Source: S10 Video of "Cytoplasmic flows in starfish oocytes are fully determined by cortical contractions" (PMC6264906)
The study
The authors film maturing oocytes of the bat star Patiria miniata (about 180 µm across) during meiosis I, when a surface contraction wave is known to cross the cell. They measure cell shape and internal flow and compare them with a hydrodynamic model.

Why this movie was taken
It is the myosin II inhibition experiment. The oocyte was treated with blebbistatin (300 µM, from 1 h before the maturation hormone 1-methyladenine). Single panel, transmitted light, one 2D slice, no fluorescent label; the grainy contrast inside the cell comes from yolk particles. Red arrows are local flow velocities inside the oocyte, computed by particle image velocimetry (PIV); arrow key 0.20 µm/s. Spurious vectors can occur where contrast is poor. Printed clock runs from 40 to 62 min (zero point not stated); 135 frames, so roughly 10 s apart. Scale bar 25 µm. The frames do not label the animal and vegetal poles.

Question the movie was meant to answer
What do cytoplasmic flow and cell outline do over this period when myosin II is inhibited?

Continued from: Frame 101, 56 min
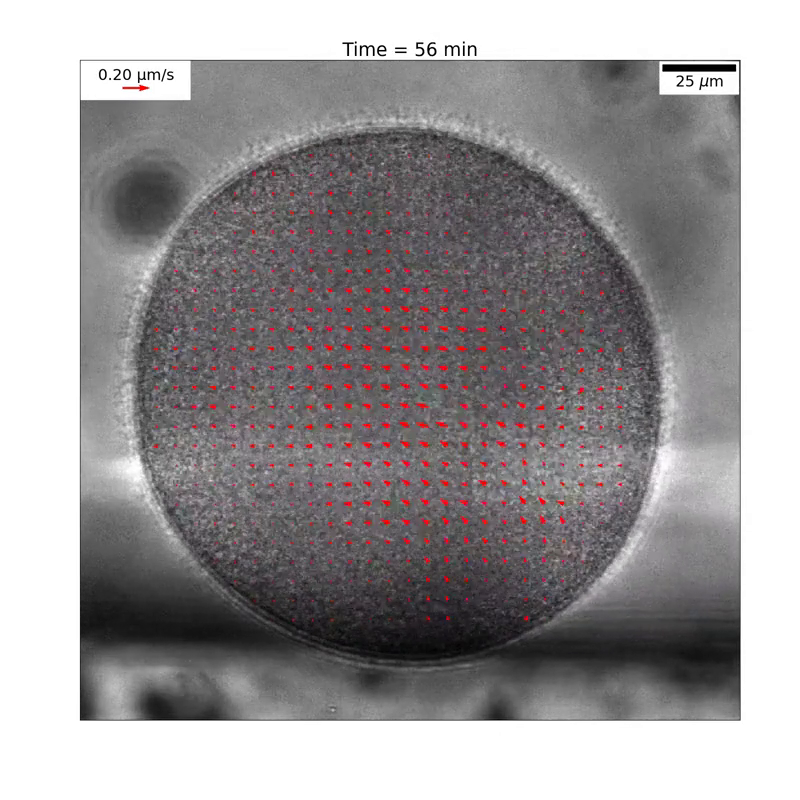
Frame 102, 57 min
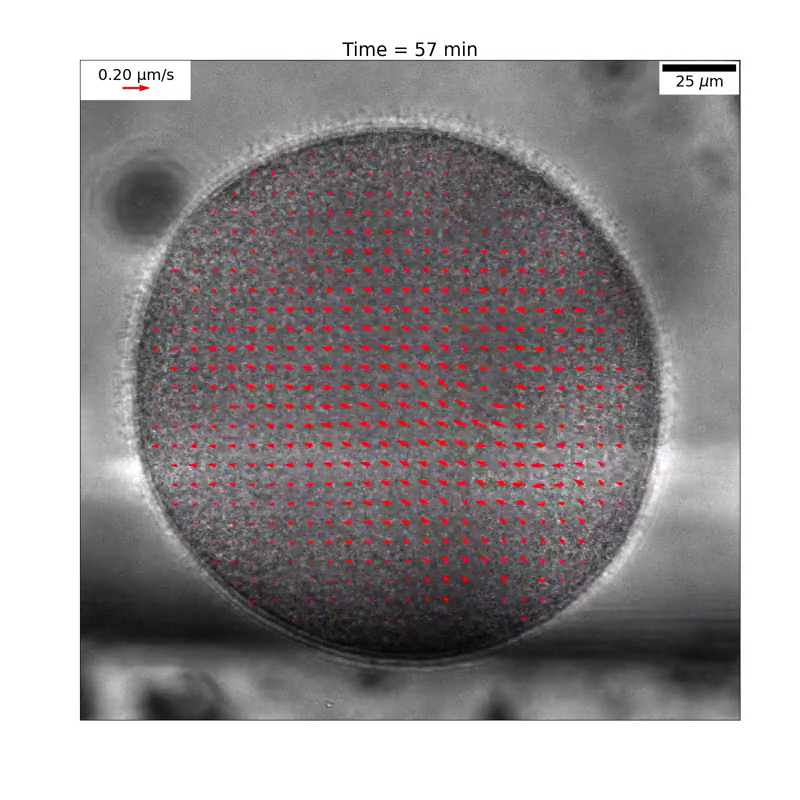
The oocyte's reversed flow spreads through more of the cell. Over these 10 seconds the vectors keep pointing away from the flicker-prone cortex, and the field fills in across both halves and toward cortex that had been nearly still. The core holds about 0.06 µm/s, with the longest vectors faster.

The two ends of the cell move with it. The far margin relaxes outward by a few tenths of a micrometre and the flicker-prone margin comes in by about the same, though it still sits slightly outside its resting position. A roll of the whole oocyte would move yolk without moving the outline, so the matching margin movement argues against roll as the whole explanation.

No deep constriction is visible. If residual myosin II is acting, it is squeezing too weakly to bend the cortex sharply, yet hard enough to move yolk in a cell where viscosity stops everything else. Recoil of the far cortex remains possible while the outline is still returning toward rest.

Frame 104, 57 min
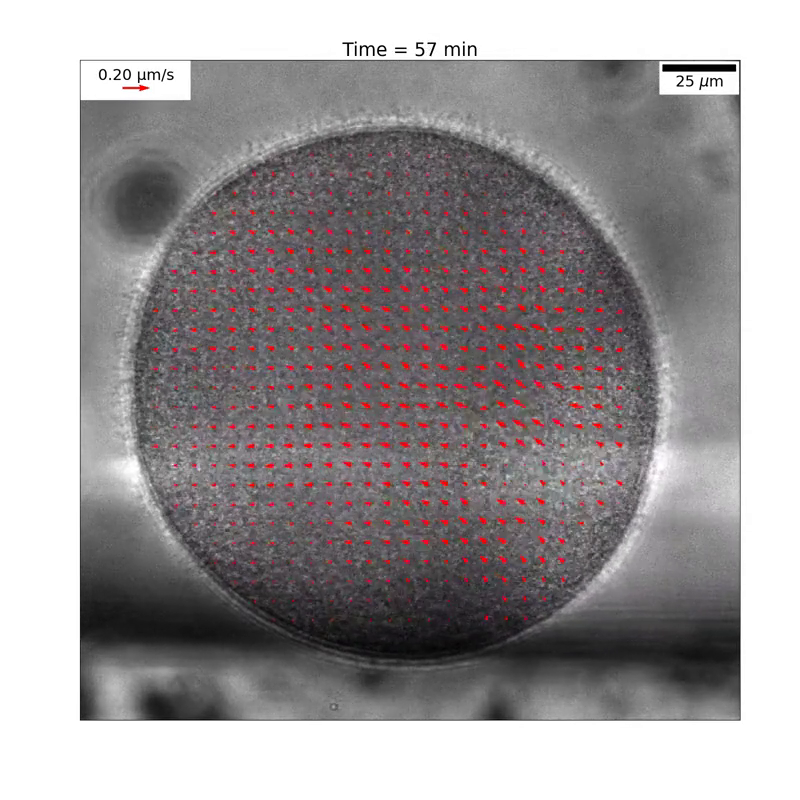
The oocyte's reversed flow holds for another 20 seconds, in the same direction, and reaches its fastest. The core moves at about 0.06 µm/s and the longest vectors reach about half the key speed. Yolk on either side of the flow axis goes at half the core speed or less, as in a flow held back near a slower wall.

The flicker-prone margin has come in by nearly another micrometre and is back close to its resting position, while the opposite margin keeps moving out. The yolk covers a little over 1 µm in the same time, so surface and interior are moving together at a speed that one frame pair hardly shows.

One patch of bright yolk near the cortex appears to stall while its neighbours keep moving. Viscous coupling makes so sharp a stop unlikely, so tracking probably failed there.

The far cortex has not yet fully recovered, so recoil could still contribute. Recoil predicts that the flicker-prone margin will now stop, whereas active squeezing predicts that it will continue inward.

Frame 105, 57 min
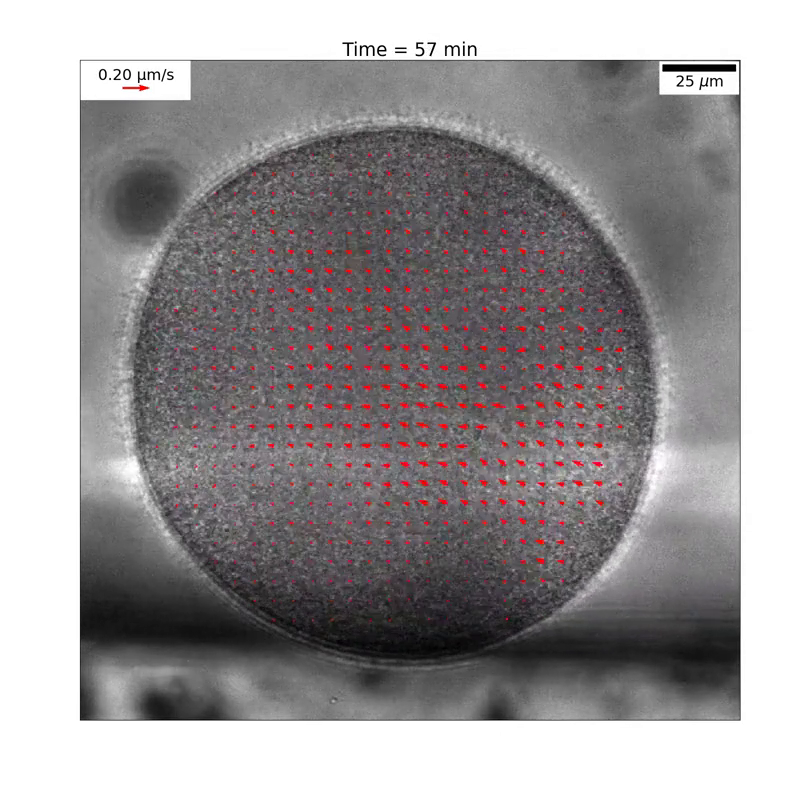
The oocyte's flicker-prone margin now passes inward of its resting position, by about half a micrometre, while yolk keeps streaming away from it. Relaxation of the first deformation would bring this margin back and stop. Going past rest suggests a new inward push on this side, probably weak cortical contraction by residual myosin II, although a slight shift of the whole cell could add to it.

The flow is now less even. Vectors shrink over much of the far half and toward two opposite stretches of cortex, while the longest run from near the flicker-prone cortex through the middle, at about half of 0.20 µm/s or less. Fast yolk near the moving cortex and slower yolk beyond it fit a push from that end, with the volume taken up by the far margin moving out or by yolk leaving this slice. The bright patch that had stalled moves with its neighbours again, which supports a tracking failure there.

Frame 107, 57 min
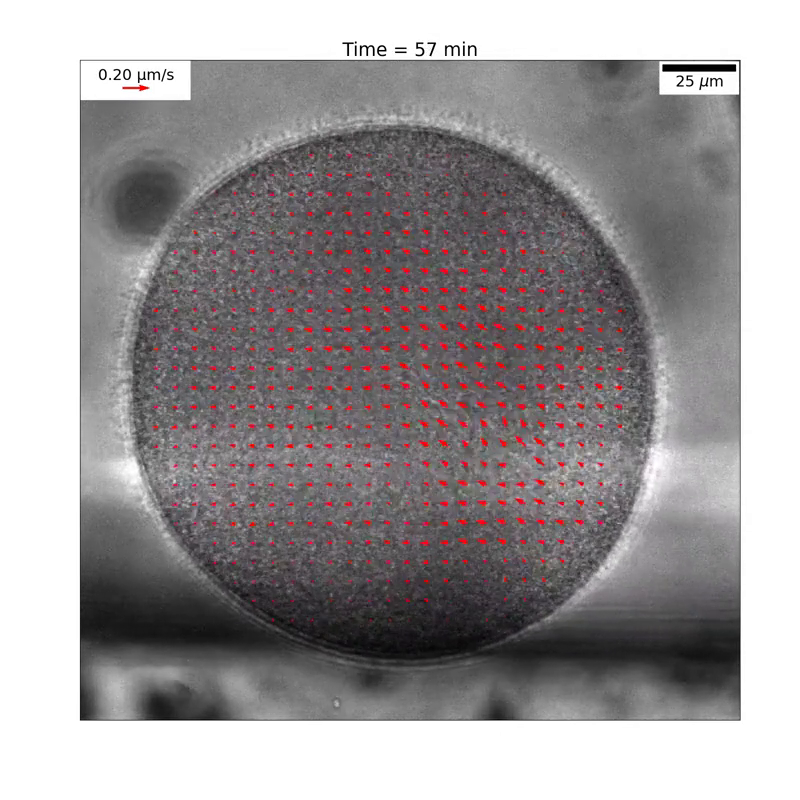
The oocyte goes on being pushed from the flicker-prone side. Over these roughly 20 seconds that margin moves in by nearly another micrometre, to about 1 to 1.5 µm inside its resting position, and the yolk keeps flowing away from it at about 0.06 µm/s in the core. The opposite margin moves outward by a similar amount, so the yolk being displaced has somewhere to go.

Motion recovers across much of the far half, so the slowing there was a passing fluctuation, but it remains slower than the half next to the moving cortex. Yolk beside the flow axis stays at about a third of the core speed, which keeps internal flow, rather than rigid movement alone, as the better reading.

Gaps with almost no motion appear in the faster half and change place within about 10 seconds. Viscous yolk would not stop and restart so locally, so these are probably tracking failures. The inward movement is broad and shallow, with no sharp furrow, as expected if most myosin II is blocked.

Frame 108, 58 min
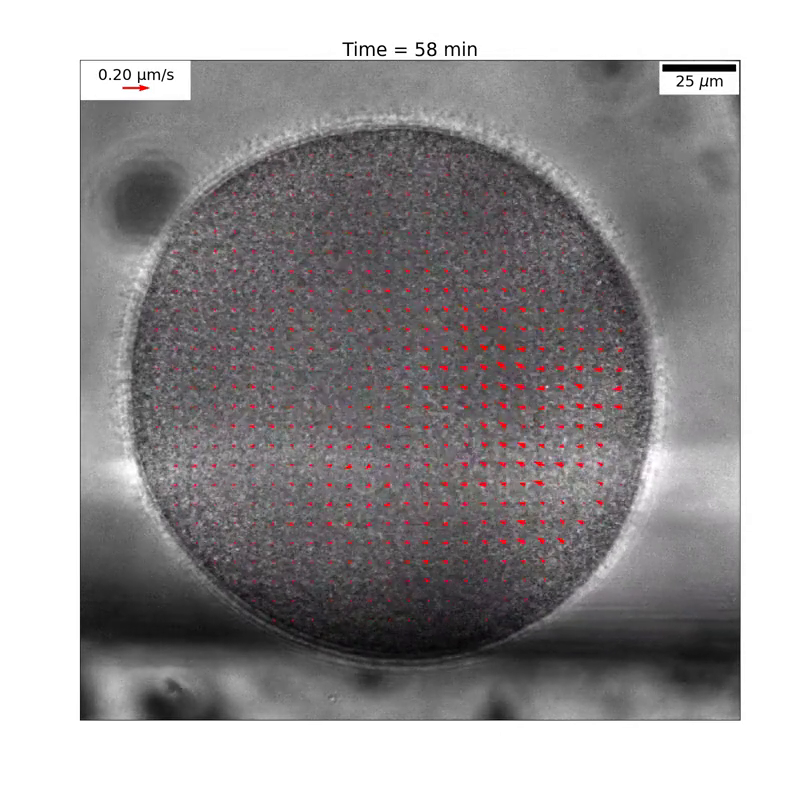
The oocyte's flow begins to subside, first on the side away from the push. Vectors have shrunk to near dots through much of the far half and along the margin at both ends, while the half next to the flicker-prone cortex still moves away from it at about 0.04 µm/s. The core has dropped by more than a third within about 10 seconds.

The flicker-prone margin is still moving in and now lies about 2 µm inside its resting position, over a broad arc that is slightly flatter than before. The far margin, which was the drawn-in one at 56 min, has returned to rest or just beyond. The inward displacement has therefore changed ends within about two minutes, in the same order as the flow turned round.

That sequence is what a weak contraction crossing the cell would leave. This slice does not clearly show it passing along the flanks, so two separate local squeezes remain possible, and nothing reports whether myosin II or Rho is active there.

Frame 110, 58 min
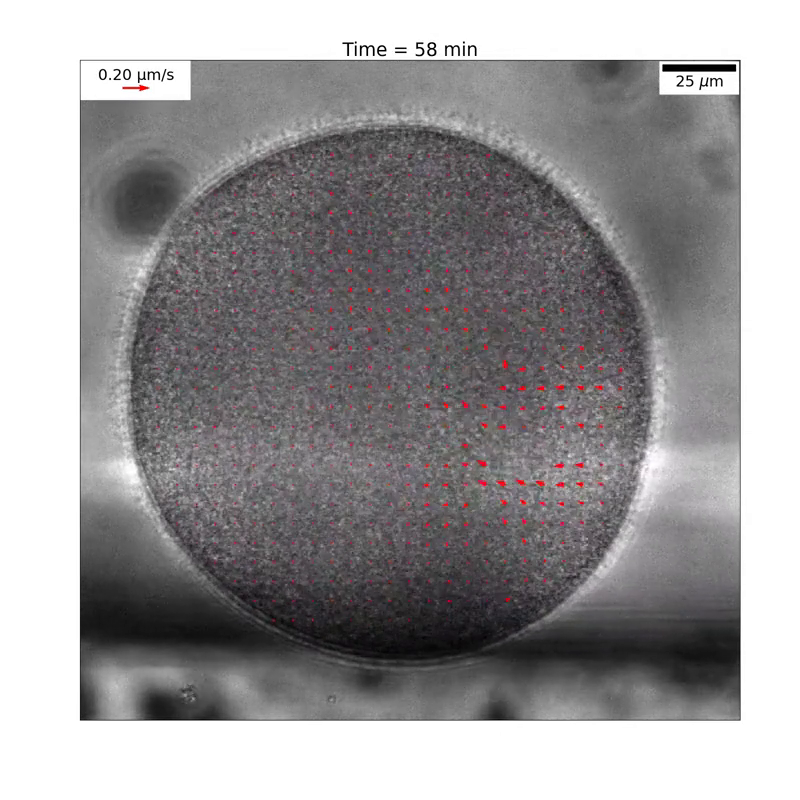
The oocyte's yolk is coming to rest as the inward movement of the flicker-prone cortex slows. Over these 20 seconds motion shrinks to near dots through the far half, the centre and most of the margin, and the core falls to about 0.02 µm/s. What remains lies in the half next to the flicker-prone cortex and still points away from it.

That margin has reached about 2.5 µm inside its resting position and is now coming in by only a fraction of a micrometre. In viscous cytoplasm the flow should stop when the wall stops, and the two are slowing together, which supports a cortical push as the driver.

The remaining vectors break into separate bands with an almost still gap between them and redraw within about 10 seconds. Edges that sharp are too abrupt for viscous yolk, so tracking errors shape much of that local pattern, though not the overall direction. The push is ending on the side opposite the one where the first inward movement was seen, as expected if a weakened contraction is finishing at this end of the cell.

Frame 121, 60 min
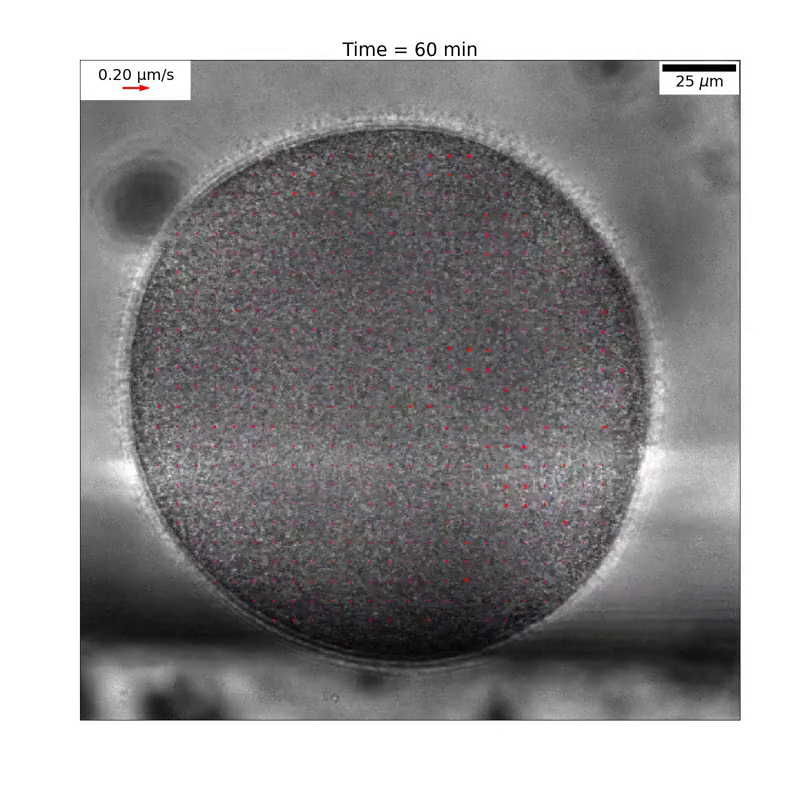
The oocyte's yolk returns to near-stillness, but the cell keeps a new shape. The last directed flow fades to noise by about 58.5 min, as the inward movement of the flicker-prone margin stops. Small clusters then flicker in that half at changing sites until 60 min, far below 0.20 µm/s.

The flicker-prone margin settles about 3 µm inside its resting position, as a broad, shallow flattening, and the opposite margin stays about 1 µm outside. It has recovered only a few tenths of a micrometre by 60 min. A whole-cell shift accounts for part of this, since one side went in and the other out, but the unequal movements and the flattening show that the cell also changed shape. A cortex that merely recoiled would have returned to rest, so it is probably held by some lasting tension or has remodelled.

Deep, sustained contraction is absent, consistent with strong but incomplete inhibition of myosin II.

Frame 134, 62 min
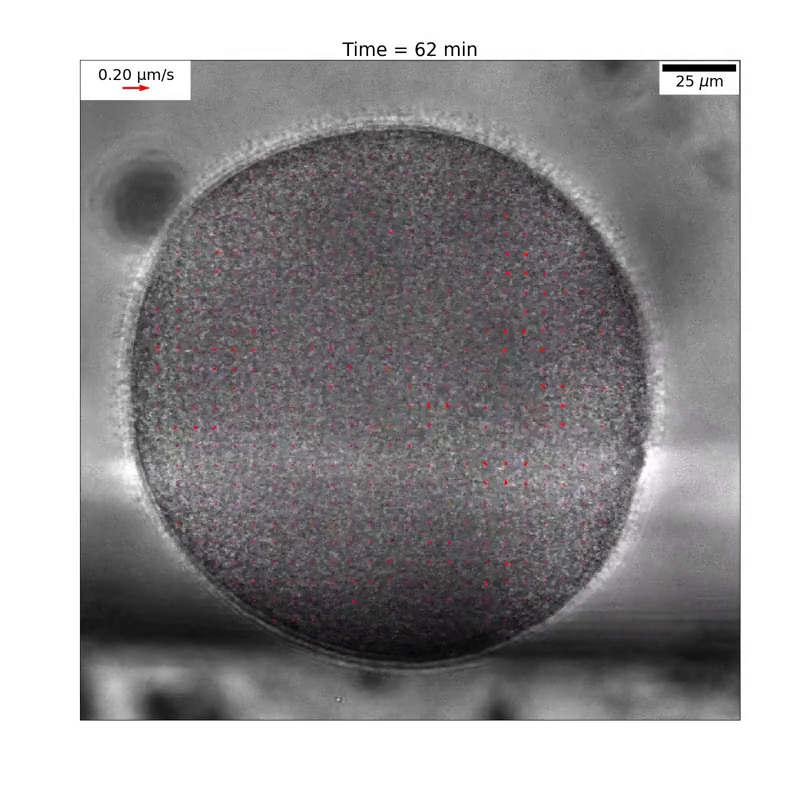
The oocyte stays mechanically quiet, without lasting yolk flow, but its flattened side is being remodelled locally. Slightly longer vectors briefly spread through the middle around 61 min, then broke back into small clusters in the flicker-prone half, and the directed flow does not resume. That margin eases outward by a few tenths of a micrometre along part of its arc, yet remains flattened.

During minute 61 a small dark bump with a notch beside it becomes distinct on the flattened margin, close to the axis of the earlier flow. If the wave ran in its usual direction, this is the animal side, where the first polar body should form. Blebbistatin was reported to leave polar body protrusion intact in starfish while preventing it from pinching off (PMC5636809), so an early polar body is plausible here. However, a bright background edge meets the cell at the same place, the bump is very small, and no spindle is visible, so a local cortical fold or an optical effect remains possible.

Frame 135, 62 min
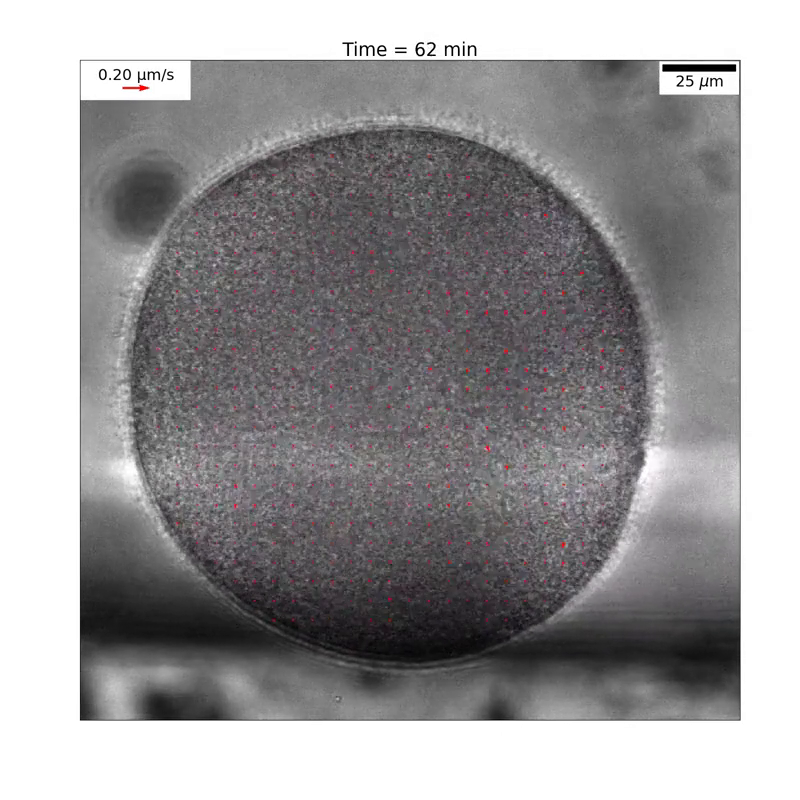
The oocyte stays mechanically quiet to the end of the record, with its flicker-prone side still slightly flattened. The yolk has no shared motion: the small vector clusters of the previous frame have dissolved into a few isolated, slightly longer ones at other sites, all far below 0.20 µm/s. Flow in viscous cytoplasm would not rearrange that abruptly, so this is most likely tracking noise.

The small bump and notch are still there and have not visibly grown in these 10 seconds. Such a short interval cannot tell a slowly emerging polar body from a static fold or from an optical effect at the bright background edge.

The closing calm means that the squeezing has ended, not that it never came.

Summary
In maturing starfish oocytes, falling Cdk1–cyclin B activity lets a Rho-driven band of cortical myosin II contraction travel from the vegetal to the animal pole (PMC5636809), deforming the cell and driving its viscous yolk. Here blebbistatin blocks myosin II's force step.

From 40 to about 54 min the oocyte was near-circular and its yolk almost still, with short-lived vectors mostly in one half. Between about 54 and 58.5 min a weak two-phase event crossed the cell. First the margin opposite that half drew in by about 2 µm, and yolk moved toward the flicker-prone cortex at up to about 0.05 µm/s in the core. After a brief pause at 56 min the flow reversed, at about 0.06 µm/s in the core and faster locally. The far margin relaxed, and the flicker-prone margin moved in to about 3 µm inside its resting position. The yolk then stayed nearly still to 62 min, with that side slightly flattened.

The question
With myosin II inhibited, flow and deformation are strongly reduced but not abolished. An untreated oocyte from the same study shows the same order at about five times the size: the margin opposite the future polar body moves in by about 11 µm, recovers, and the polar body side then moves in by some 15 µm. The simplest reading is a weakened surface contraction wave, which would put the animal pole in the flicker-prone half. The background did not move, and the core moved farther and faster than yolk beside the flow axis, so stage drift and rigid movement do not explain it alone. A slight whole-cell shift probably contributes. The residual could come from incompletely inhibited myosin II; this movie has no reporter to show that. A solvent control, and labels for Rho and myosin II, would be needed to assign the cause.

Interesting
1. The flow reverses within about 20 seconds at 56 min, as the inward margin changes ends. This could be one weak band passing from pole to pole, or two separate squeezes; travel along the flanks is not clearly resolved. Confidence: high in the reversal, moderate in a weakened wave. Test: image Rho and myosin II together in blebbistatin and vary the dose.

2. A small bump with a notch appears near 61 min on the flattened margin. It could be an early polar body, since blebbistatin leaves protrusion intact (PMC5636809) and another treated oocyte in the study forms one, or a fold or optical effect at a bright background edge. Confidence: low to moderate. Test: label spindle and membrane, and film longer.

3. Flickering vectors favour the half with the faint darker patch. Yolk texture there changes much faster from frame to frame than in the far half, although its contrast is similar, so granules may jostle more where germinal vesicle contents mixed in. Faster optical change there is another explanation. Confidence: high in the bias, low in the cause. Test: track injected beads, map the germinal vesicle beforehand, and repeat PIV on a fixed oocyte.

